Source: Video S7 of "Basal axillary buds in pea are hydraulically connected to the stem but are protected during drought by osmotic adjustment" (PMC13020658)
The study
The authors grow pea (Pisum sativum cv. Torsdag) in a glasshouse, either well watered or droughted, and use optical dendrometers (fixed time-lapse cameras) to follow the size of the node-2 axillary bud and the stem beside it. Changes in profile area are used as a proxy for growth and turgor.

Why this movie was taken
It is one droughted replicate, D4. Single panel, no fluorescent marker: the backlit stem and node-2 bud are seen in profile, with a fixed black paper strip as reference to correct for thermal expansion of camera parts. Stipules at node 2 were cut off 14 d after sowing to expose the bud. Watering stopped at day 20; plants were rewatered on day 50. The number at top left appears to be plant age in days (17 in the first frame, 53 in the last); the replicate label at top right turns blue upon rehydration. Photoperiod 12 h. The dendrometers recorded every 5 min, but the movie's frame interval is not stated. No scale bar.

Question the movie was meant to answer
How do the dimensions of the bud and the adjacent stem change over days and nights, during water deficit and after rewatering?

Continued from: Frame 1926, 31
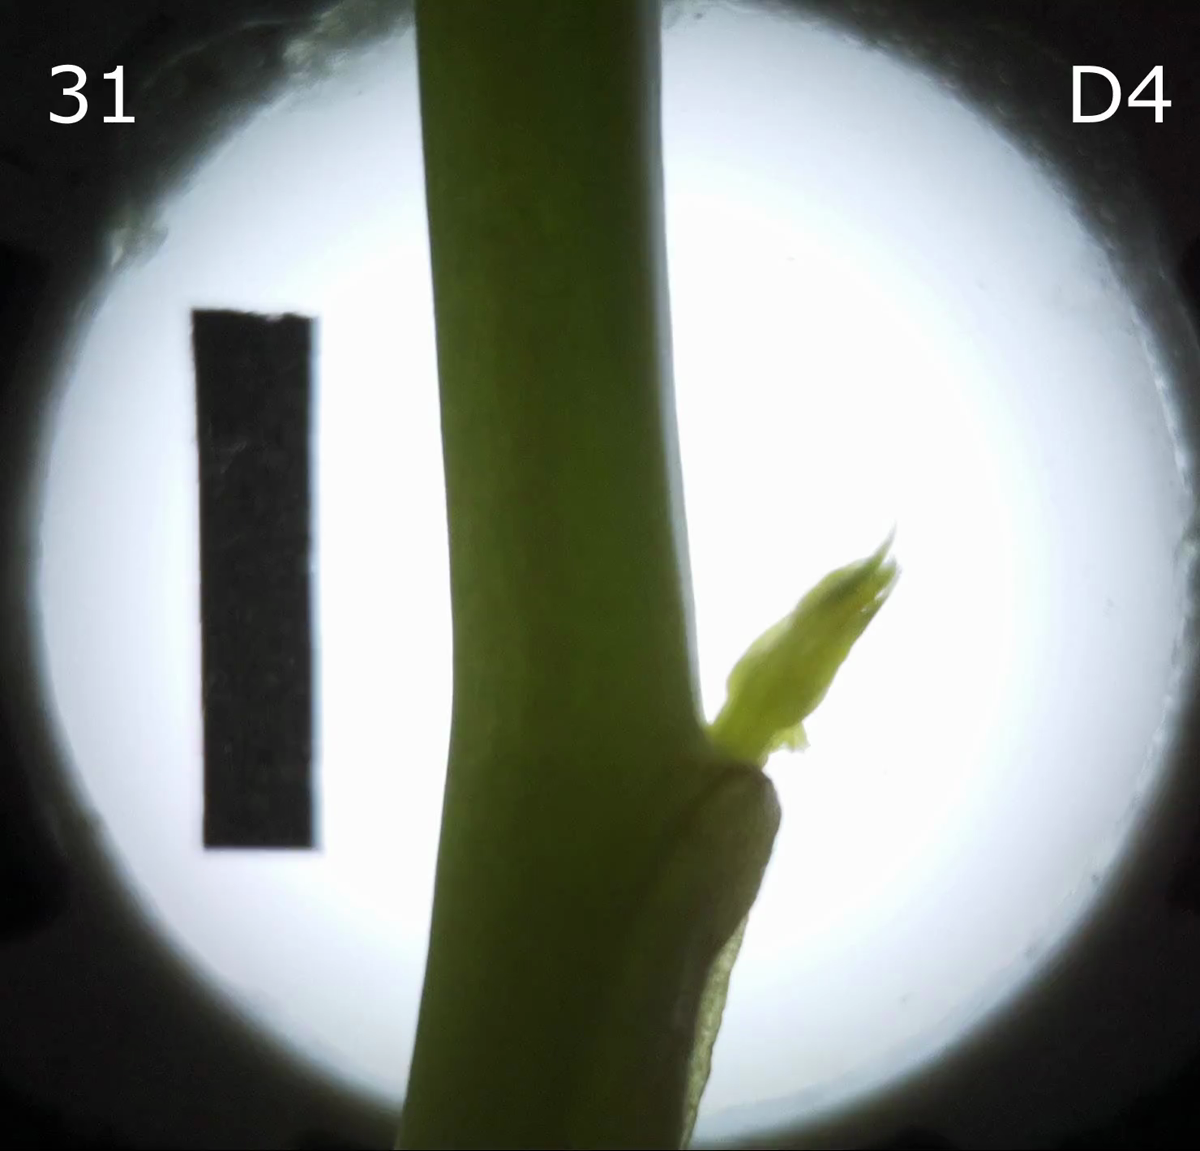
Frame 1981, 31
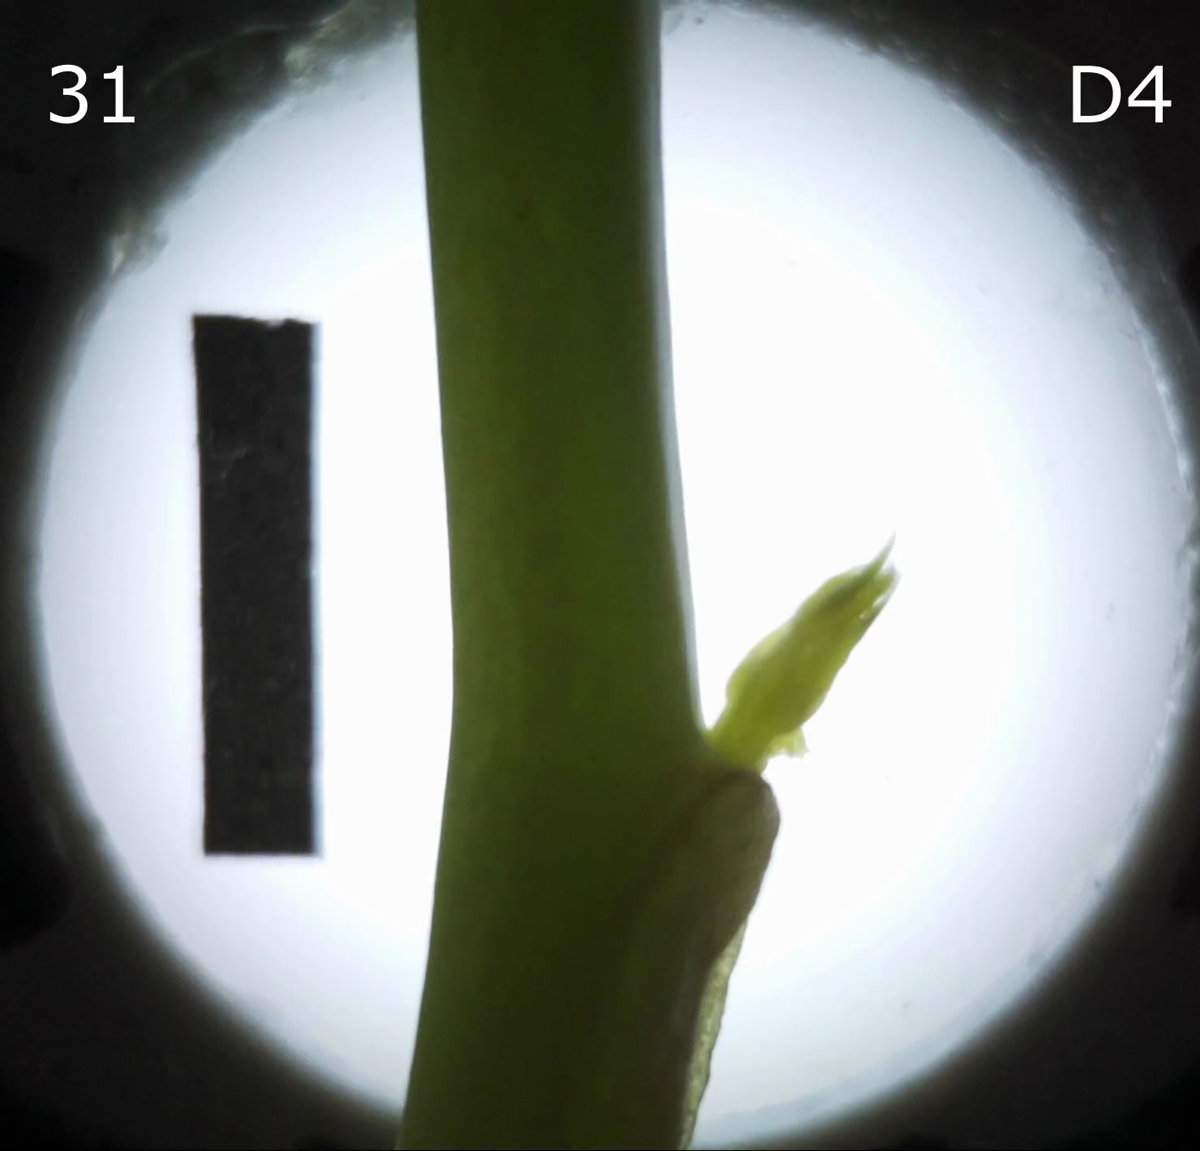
The stem and bud hold full size through the night and then start to lose water as day 31 begins. The stem stays level in the dark and narrows by about half a percent at the end. The bud contracts by about one and a half percent and its thin leaf tip dips slightly below what the reference strip accounts for. Bud, node and strip drop together at the same time as the camera warms, which marks morning.

The level night fits tissue that had already refilled by the previous evening. The morning fall is too small for wilting and is better read as transpiration pulling stored water out before root uptake catches up. The leaf tip's dip probably belongs to the same small loss of turgor.

The bud keeps its contoured outline and the same gaps between its leaf tips, and a night at full size brings no outgrowth.

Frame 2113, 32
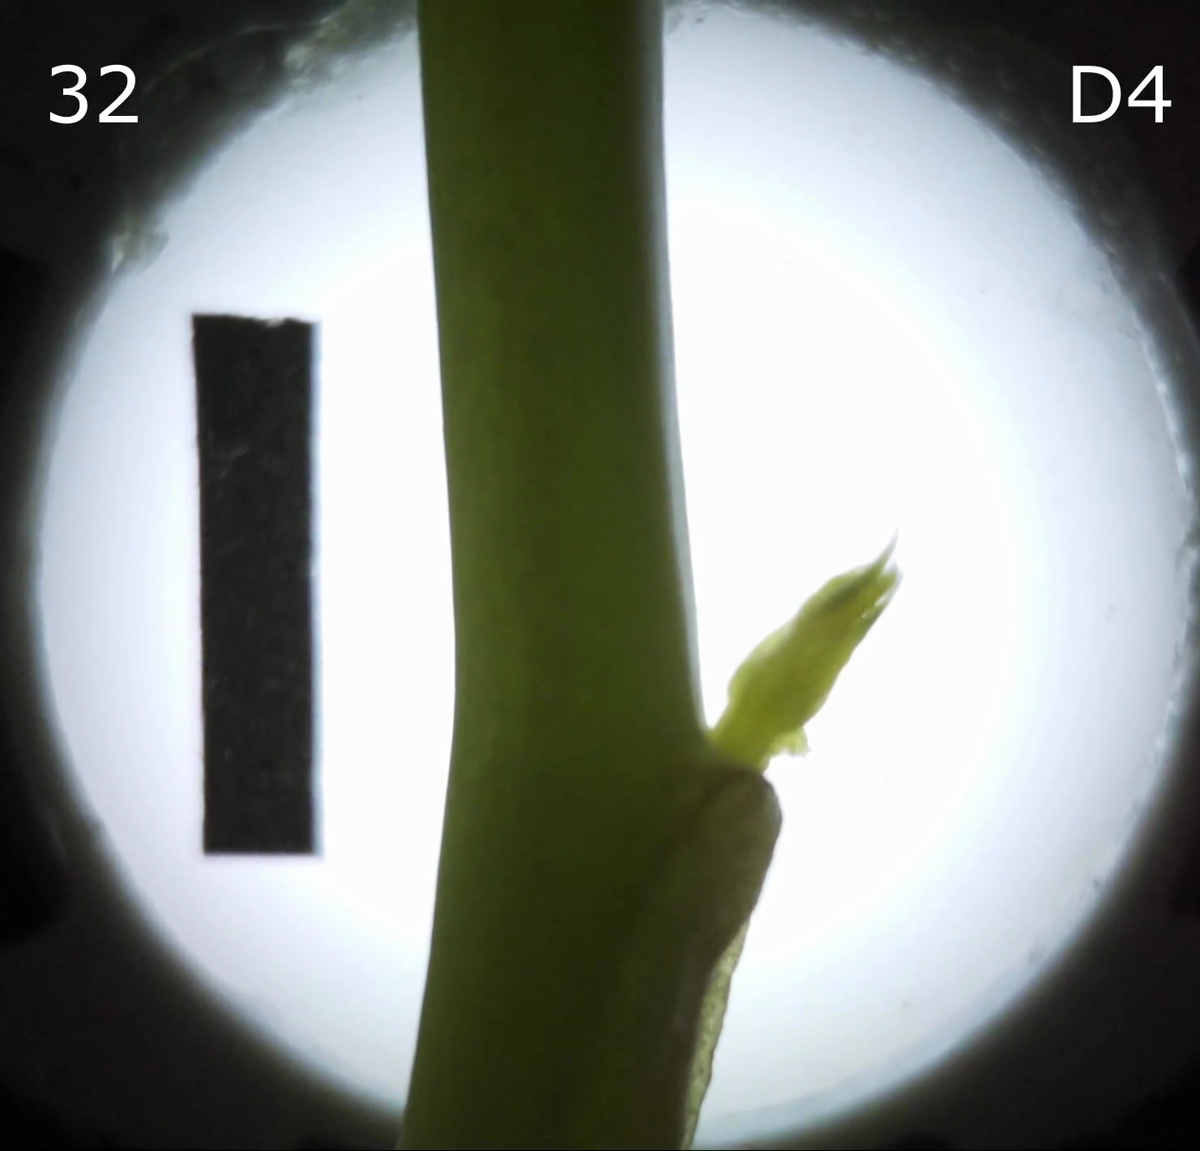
The stem and bud pass through another full daily cycle into day 32, twelve days after watering stopped, and end where they began. The stem narrows by day, swells by about one percent overnight and is narrowing again at the end. The bud contracts by day and regains about two percent before dawn, which also explains why its thin leaf tip rises and falls without growing. Its contours and leaf-tip gaps are unchanged.

The stretch runs from one morning to the next. The stem's nightly maximum now stays level instead of rising, so its slow thickening has stalled. Radial growth needs turgor above the wall yield point, and drying soil may now leave too little at night, although refilling itself still looks complete. The daily swing, at about one percent, is roughly twice that seen under watering.

Stem and bud shift sideways together relative to the reference strip, so the shoot has probably leaned slightly. The bud remains restrained.

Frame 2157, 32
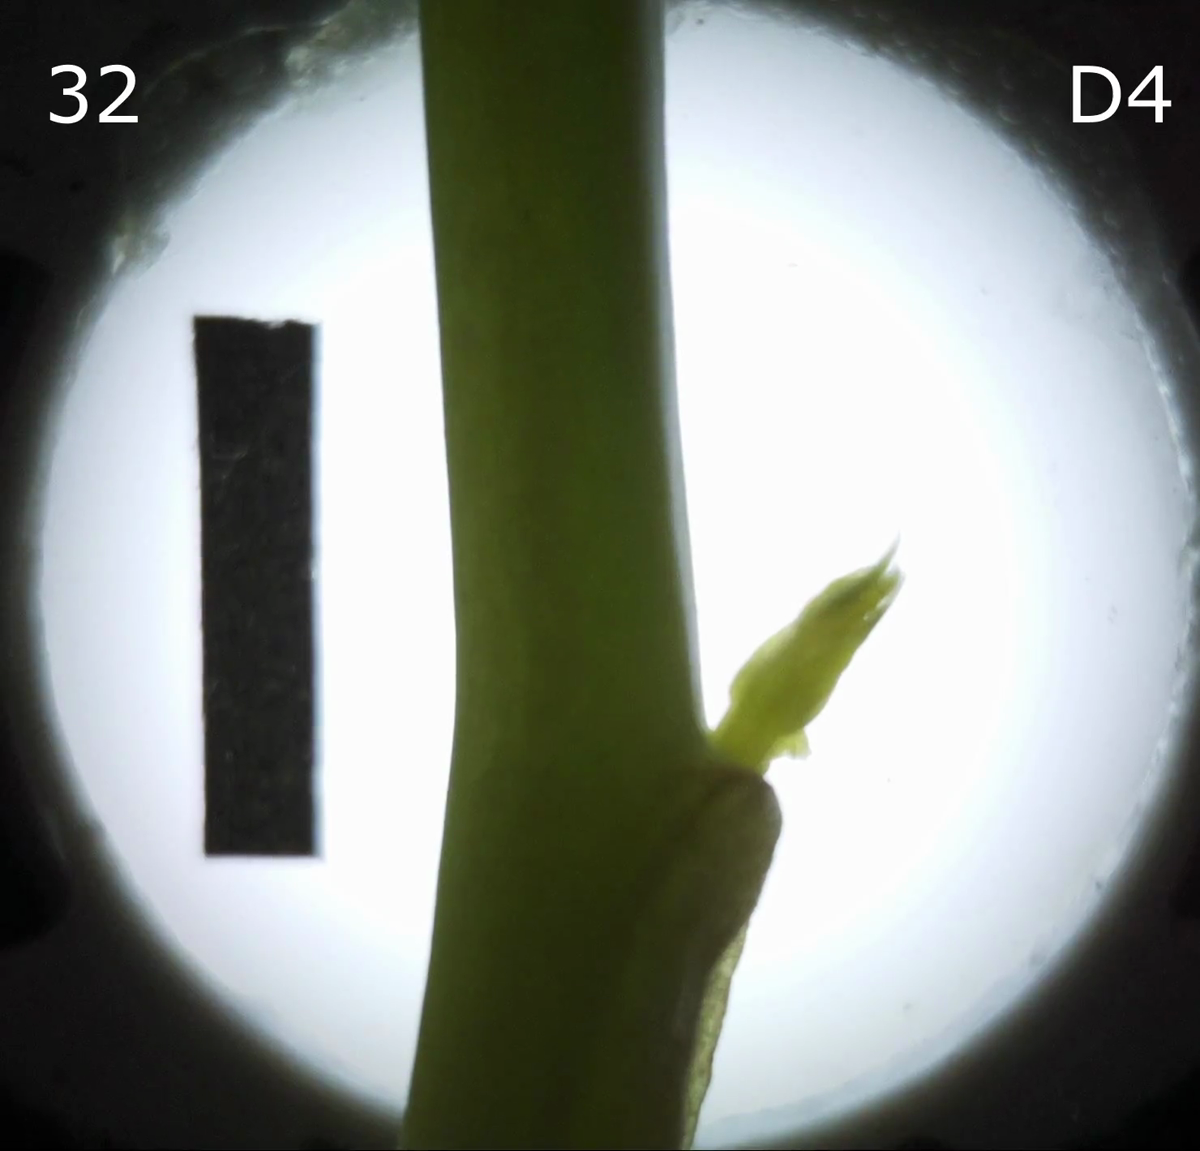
The stem loses water through the morning of day 32 and regains it by late afternoon, ending at the width it started with. It narrows by a little over half a percent around midday and then recovers before night. The bud stays in its daytime, slightly contracted state throughout, about two percent below its pre-dawn size, with its length, contours and leaf-tip gaps unchanged. Bud, stem and reference strip shift together with camera movement.

The stretch lies within the warm daytime phase. A recovery that begins in the afternoon suggests that transpiration falls before dark, perhaps as stomata close early or as light and temperature decline, letting root uptake catch up. The movie cannot separate these.

The thin leaf tip's small dip is within measurement error. The bud shows no outgrowth.

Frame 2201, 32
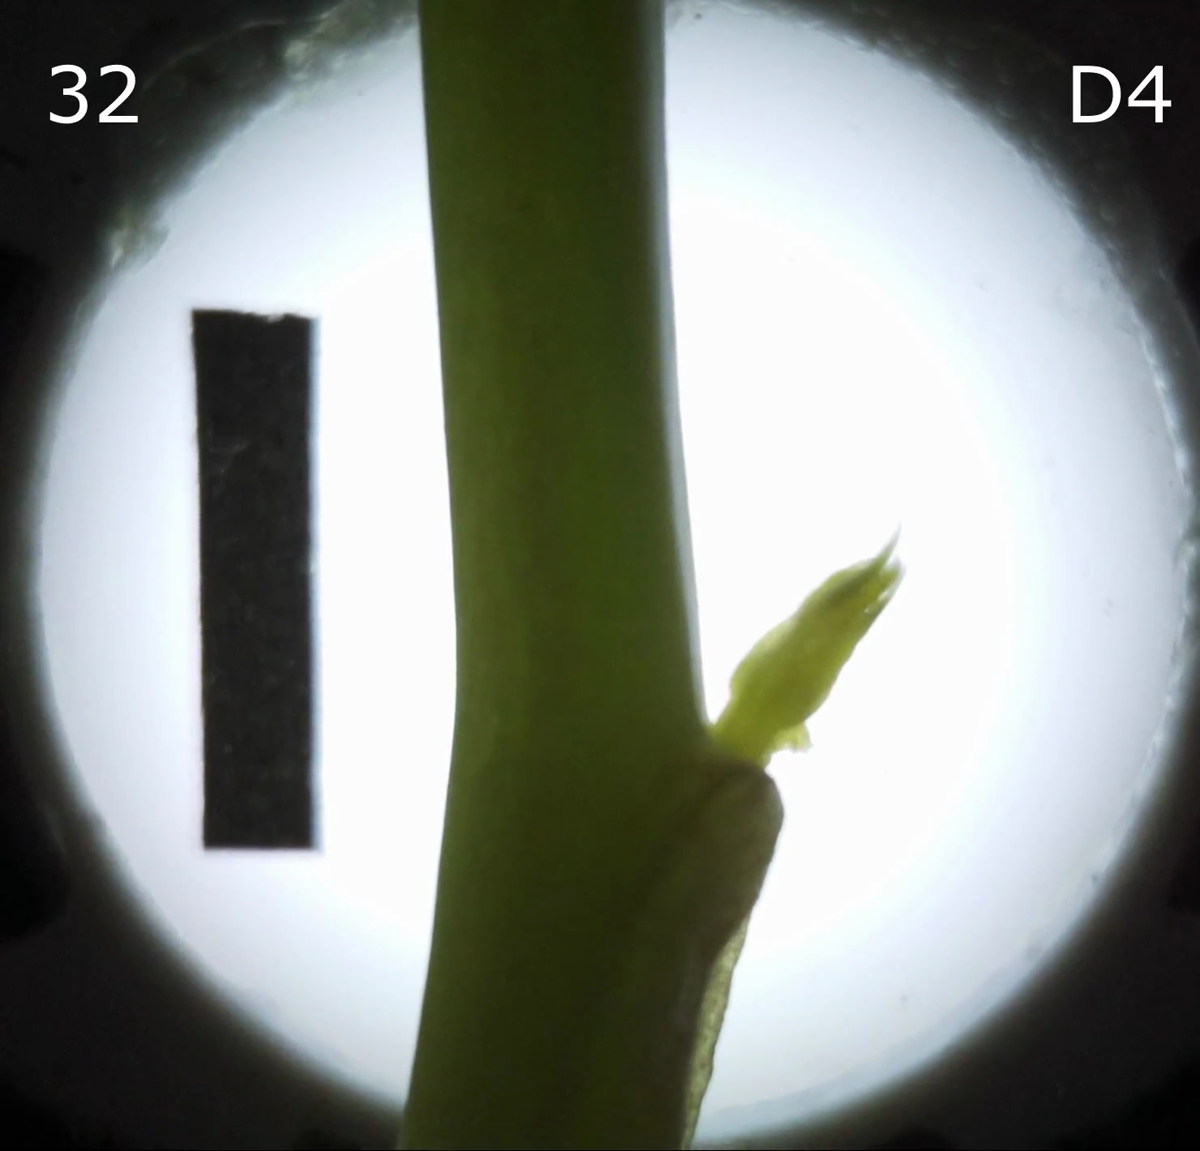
The stem and bud refill as day 32 ends. The stem widens by about half a percent and the bud regains about one and a half percent, with its thin leaf tip rising slightly beyond what the reference strip explains. The bud keeps its contours and leaf-tip gaps, so the tip's rise reflects recovered turgor rather than growth. Bud, node and strip also rise together as the camera cools.

The interval lasts about eight hours, from late daytime into darkness. As transpiration falls, xylem tension should relax and water should move back into the stem's living cells and the bud. The tip has dipped as the camera warms and risen as it cools for several days, but the accompanying change in bud size shows that part of that rhythm is real water movement and not only imperfect strip correction.

Both organs return to their previous night's size, so twelve days without watering have not yet left a lasting deficit.

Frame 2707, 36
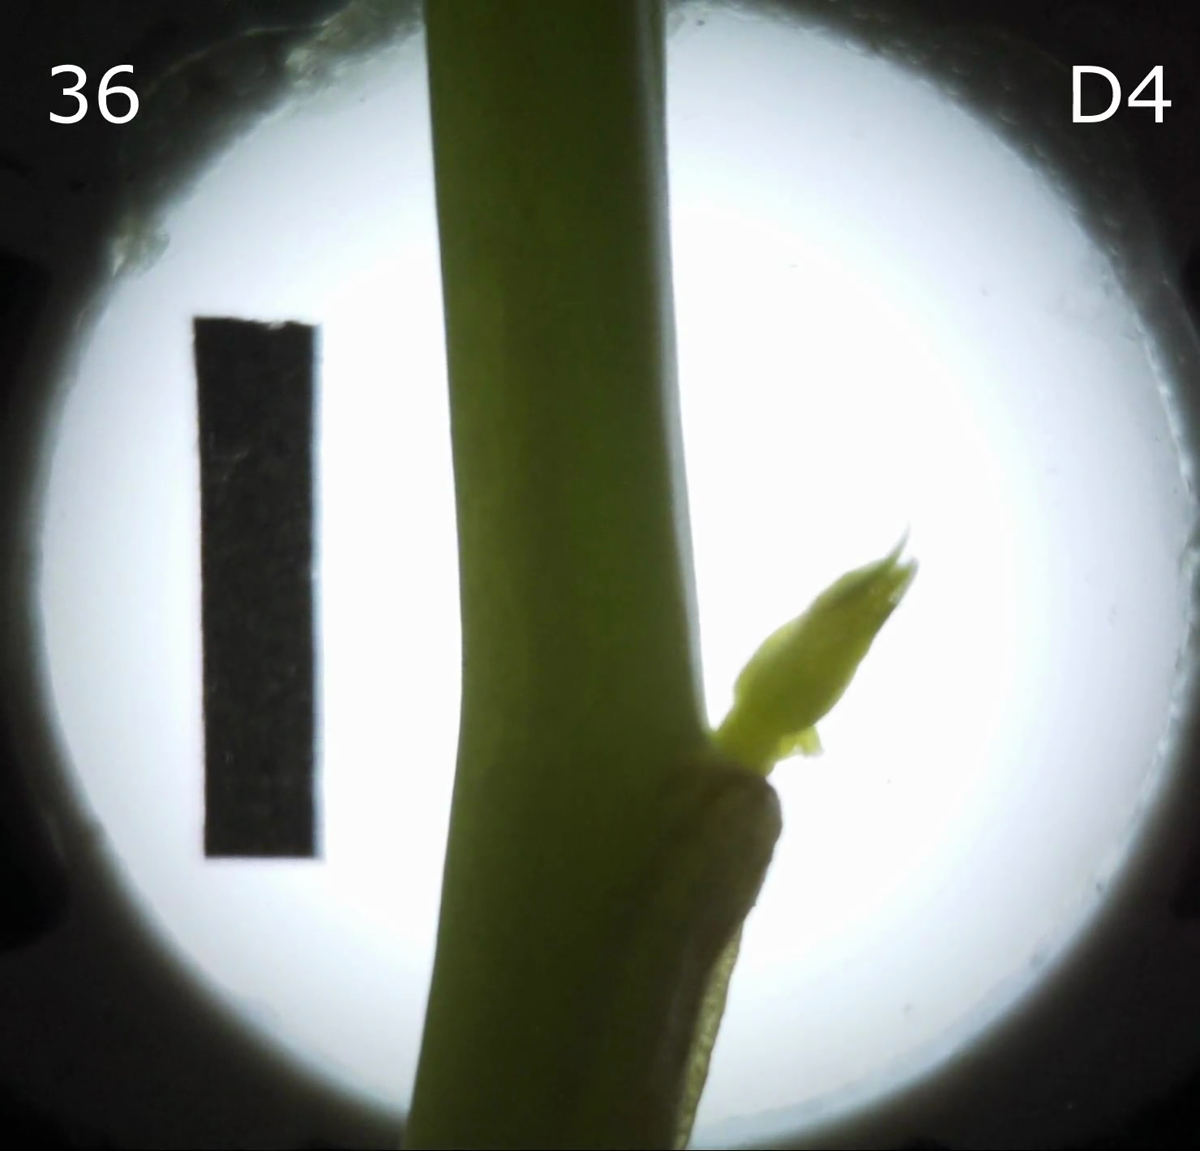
The stem now swings much more widely between day and night, while the bud starts to grow. Sixteen days after watering stopped, the stem narrows by more than two percent during day 36, against about one percent on day 32, yet before dawn it is only about half a percent below its earlier size. Most of the narrowing seen at the end of this stretch is therefore an afternoon deficit that has so far been almost fully refilled at night. Drying soil probably limits root uptake by day, so transpiration draws more from the stem's living tissue.

The bud begins to enlarge late on day 34 and is about one eighth larger in profile by day 36, with a longer, broader body. The gain comes mainly between afternoon and dawn and pauses in the morning, as expected if its cells expand when turgor is highest. Keeping that turgor may need imported sugars or other solutes. Complete dormancy now looks less likely than slow, restrained growth.

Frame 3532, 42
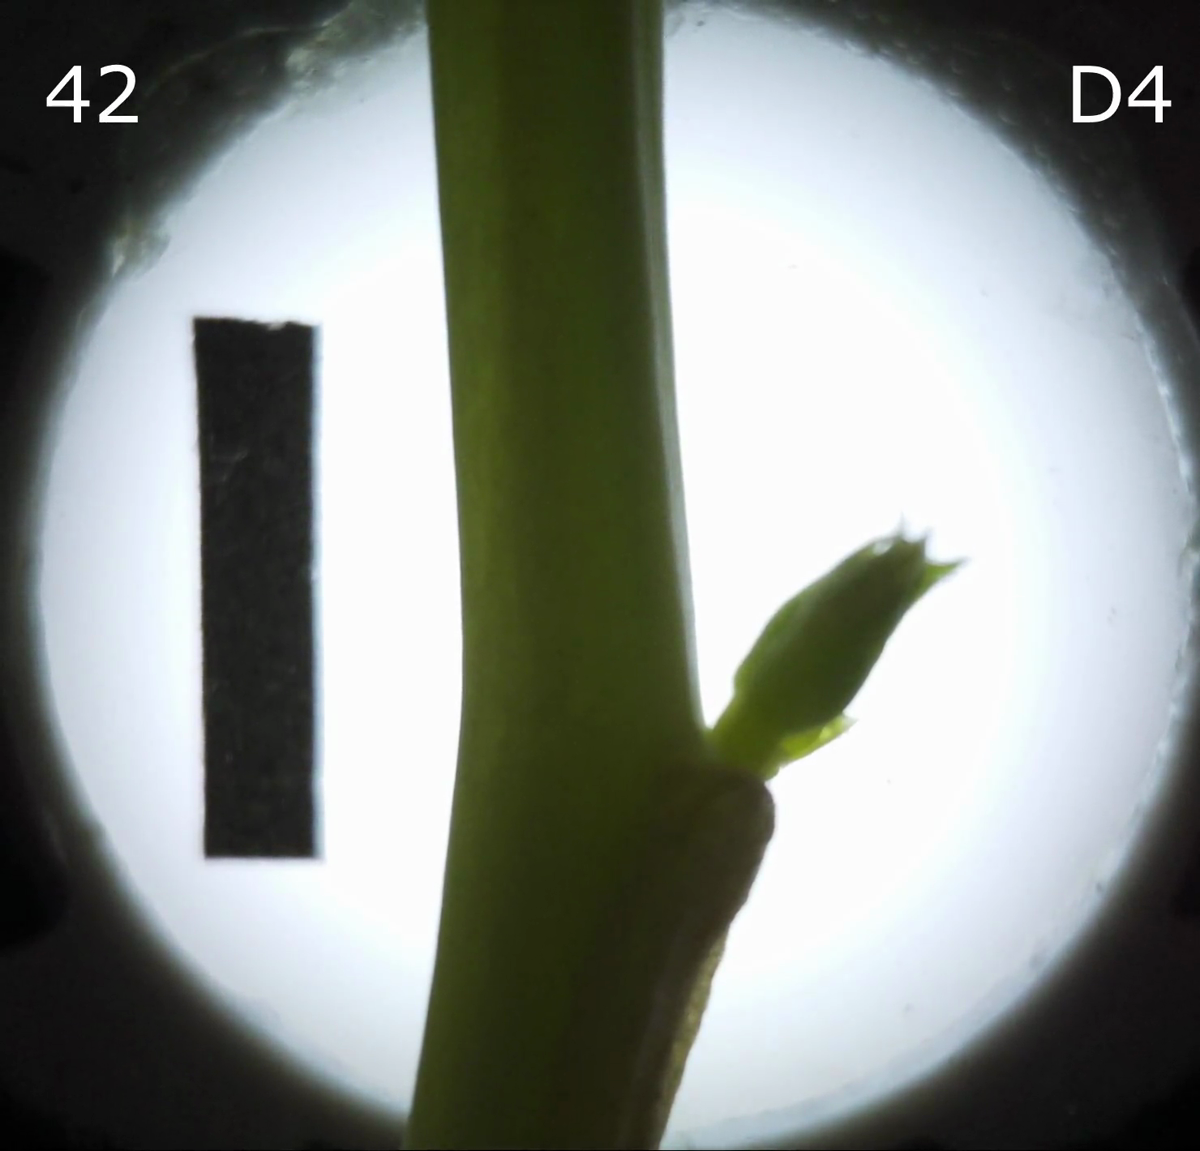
The bud enlarges strongly as the stem loses more water, 22 days after watering stopped. Its profile grows by nearly half: it broadens by about a quarter, its tips spread into several points and its lower flap lengthens. Growth is fastest over days 37 to 39, mostly from afternoon to dawn, and levels off by about day 41. For the cells to expand they must hold turgor above the wall yield point, perhaps by importing solutes against rising xylem tension.

The bud now transmits much less light although the stem hardly darkens, which fits thicker, overlapping young leaves and probably more chlorophyll. The stalk remains short, so leaves are developing without obvious branch elongation.

The stem's pre-dawn width falls by about two percent and its daytime dip reaches two to three percent, so nightly refilling is no longer complete. Its flanks start to flatten into facets, as a partly emptied stem would. On days 41 and 42 the bud too contracts by about three percent by day and recovers at night. The cut base has thinned further, probably by drying.

